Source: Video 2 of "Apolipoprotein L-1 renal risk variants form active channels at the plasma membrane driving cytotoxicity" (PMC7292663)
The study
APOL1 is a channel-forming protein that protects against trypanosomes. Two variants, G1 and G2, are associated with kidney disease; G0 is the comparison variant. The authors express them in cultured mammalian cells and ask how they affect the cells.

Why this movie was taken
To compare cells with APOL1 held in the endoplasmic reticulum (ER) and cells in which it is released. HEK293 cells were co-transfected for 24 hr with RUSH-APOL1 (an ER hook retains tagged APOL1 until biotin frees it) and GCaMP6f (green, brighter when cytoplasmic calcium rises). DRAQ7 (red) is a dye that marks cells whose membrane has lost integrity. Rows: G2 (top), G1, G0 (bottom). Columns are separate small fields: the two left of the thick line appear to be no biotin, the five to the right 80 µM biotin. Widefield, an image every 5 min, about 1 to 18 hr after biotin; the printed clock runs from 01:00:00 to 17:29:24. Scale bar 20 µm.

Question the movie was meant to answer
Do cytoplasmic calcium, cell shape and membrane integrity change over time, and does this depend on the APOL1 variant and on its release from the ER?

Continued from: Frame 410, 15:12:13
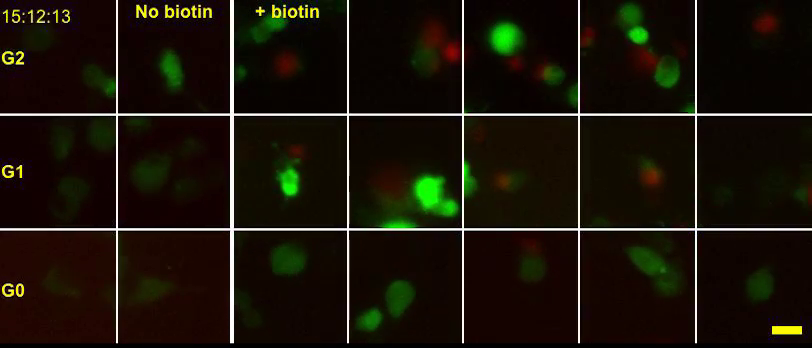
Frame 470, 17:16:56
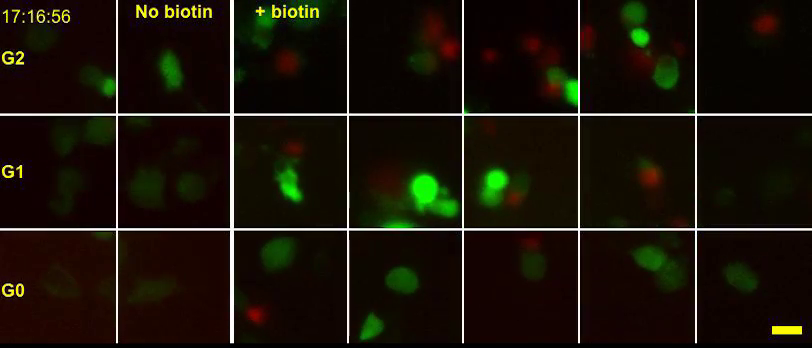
Lysis claims another G2 cell with released APOL1, while the remaining calcium-loaded cells persist. A large G2 sphere is intact at 15:33 and gone by 15:53; compact DRAQ7 appears in its place by 16:14 and strengthens, following the earlier order of protein loss before nuclear staining. A saturated cell at that field's edge at 17:16 may have brightened or drifted in.

One knobbed G1 cell smooths into a sphere, leaving small fragments beside it that were probably pinched-off blebs; the other stretches. Both still exclude DRAQ7. A bright G1 cell and its dimmer partner drift in together beside a dead nucleus. The faint elongated body there turns relative to that nucleus, so it is a separate dim cell; the slow responder's faint remnant hardly moves and stays ambiguous.

One very dim G0 cell probably dies in place: its GCaMP6f vanishes at about 15:37 as a DRAQ7 spot begins there, clear by 15:45 and then strengthening. It shows no rounding into a bright sphere and no calcium overload first, so this looks like a different, perhaps background, death. DRAQ7 also keeps building over the dim body beside another G0 cell. Followed G0 cells keep remodelling without sustained brightening, and unreleased cells mostly stay dim.

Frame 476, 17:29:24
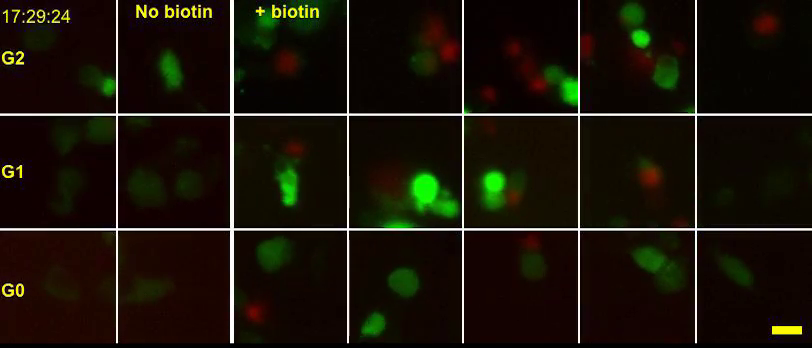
No new cell ruptures in these last 12 minutes, so the surviving calcium-loaded G2 and G1 cells still hold GCaMP6f and exclude DRAQ7. A dead nucleus that overlapped a moderate G2 cell slides off it by 17:25, confirming that this cell is intact. The saturated G2 cell at that field's edge moves further in, making drift a likelier explanation for its appearance than sudden brightening. The remaining knobbed G1 cell swings from oblique to upright by 17:29 and stays lumpy, so it is loosely held but not lysed.

One treated G0 cell stretches from an oval into a spindle while dim, and another loses its triangular points, so both still remodel. Unreleased cells barely change.

Across the movie, released G2 and G1 are followed by sustained calcium rise, then rounding and detachment, and often lysis hours later; followed G0 and unreleased cells show no such sequence. This fits a variant-dependent leak after ER exit, probably at the surface, though these frames cannot locate it.

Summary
HEK293 cells make APOL1 held in the ER until biotin frees it. They normally keep cytosolic calcium low with pumps and ER stores. At 1:00 most cells are dim and attached, though one treated G2 and one treated G1 cell are already round and bright. From about 1:20, other cells with released G2 or G1 lose calcium control, each on its own schedule, and new cells keep joining until about 11:30. GCaMP6f often rises while the cell is still spread; the cell then rounds, sometimes blebs, and some lose their grip, the first from about 2:55. This fits a growing APOL1 cation leak that overwhelms the pumps, with ion and water gain weakening the cortex and adhesions; one G2 sphere visibly swells in its last hour. Responders exclude DRAQ7 for hours. Lysis starts near 7:26 and recurs until about 15:45: GCaMP6f drains away, then DRAQ7 builds up on the nucleus. Some bright cells survive to 17:29. Followed G0 and unreleased cells stay mostly dim, and many keep remodelling their edges.

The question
Yes, all three change, and the change depends on both variant and release. By 4:32, most followed cells with released G2 or G1 are bright and many are round, while G0 and unreleased cells remain dim and attached. The 10:50 and 17:29 frames show DRAQ7 replacing many G2 and G1 cells.

The movie answers the pattern clearly but the mechanism only partly. Fields are few and selected, and dead cells drift in. G0 is not free of death: one very dim G0 cell apparently lyses in place near 15:37, and DRAQ7 builds slowly over a dim body beside another from about 12:20, neither after a calcium overload. APOL1 itself is not visible, so dose, surface arrival and calcium source remain unknown. In the companion CHO movie an ER calcium sensor does not drop as cytosolic calcium rises, which favours entry, whereas other work in HEK293 cells with G1 reports sodium and potassium flux first, then calcium release from the ER (PMC10904047). Surface APOL1 was needed for killing in podocytes (PMC10866943).

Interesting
1. GCaMP6f is usually lost before DRAQ7 becomes visible, by about 4 to 20 minutes, and the dye then builds for tens of minutes; in one G2 cell both changes fall within one or two images. A large breach may empty the cytosol while dye accumulates slowly on DNA. I am fairly sure of the order but not the cause. Dyes and dextrans of several sizes, imaged every few seconds, would test it.

2. Time to failure varies widely: some G1 cells overload within two hours, while one stays flat until about 4:45, climbs for more than two hours before saturating, and lyses some eight and a half hours after its climb began. APOL1 dose or pump capacity may set the delay. The variation is clear, its cause a guess. Fluorescent APOL1 measured in the same cells, with pump inhibitors at low dose, would test this.

3. Several rounded cells dim and then brighten again before lysis: one G1 cell is lowest near 3:17, and two G2 cells near 4:20 and 5:00. The different times argue against a shared lamp or focus change and suggest temporary calcium recovery before renewed overload. Confidence is modest, because each cell's own focus or sensor dilution could contribute. A ratiometric calcium sensor with confocal stacks would test it; calcium removal or biotin washout could then show whether overload is reversible.

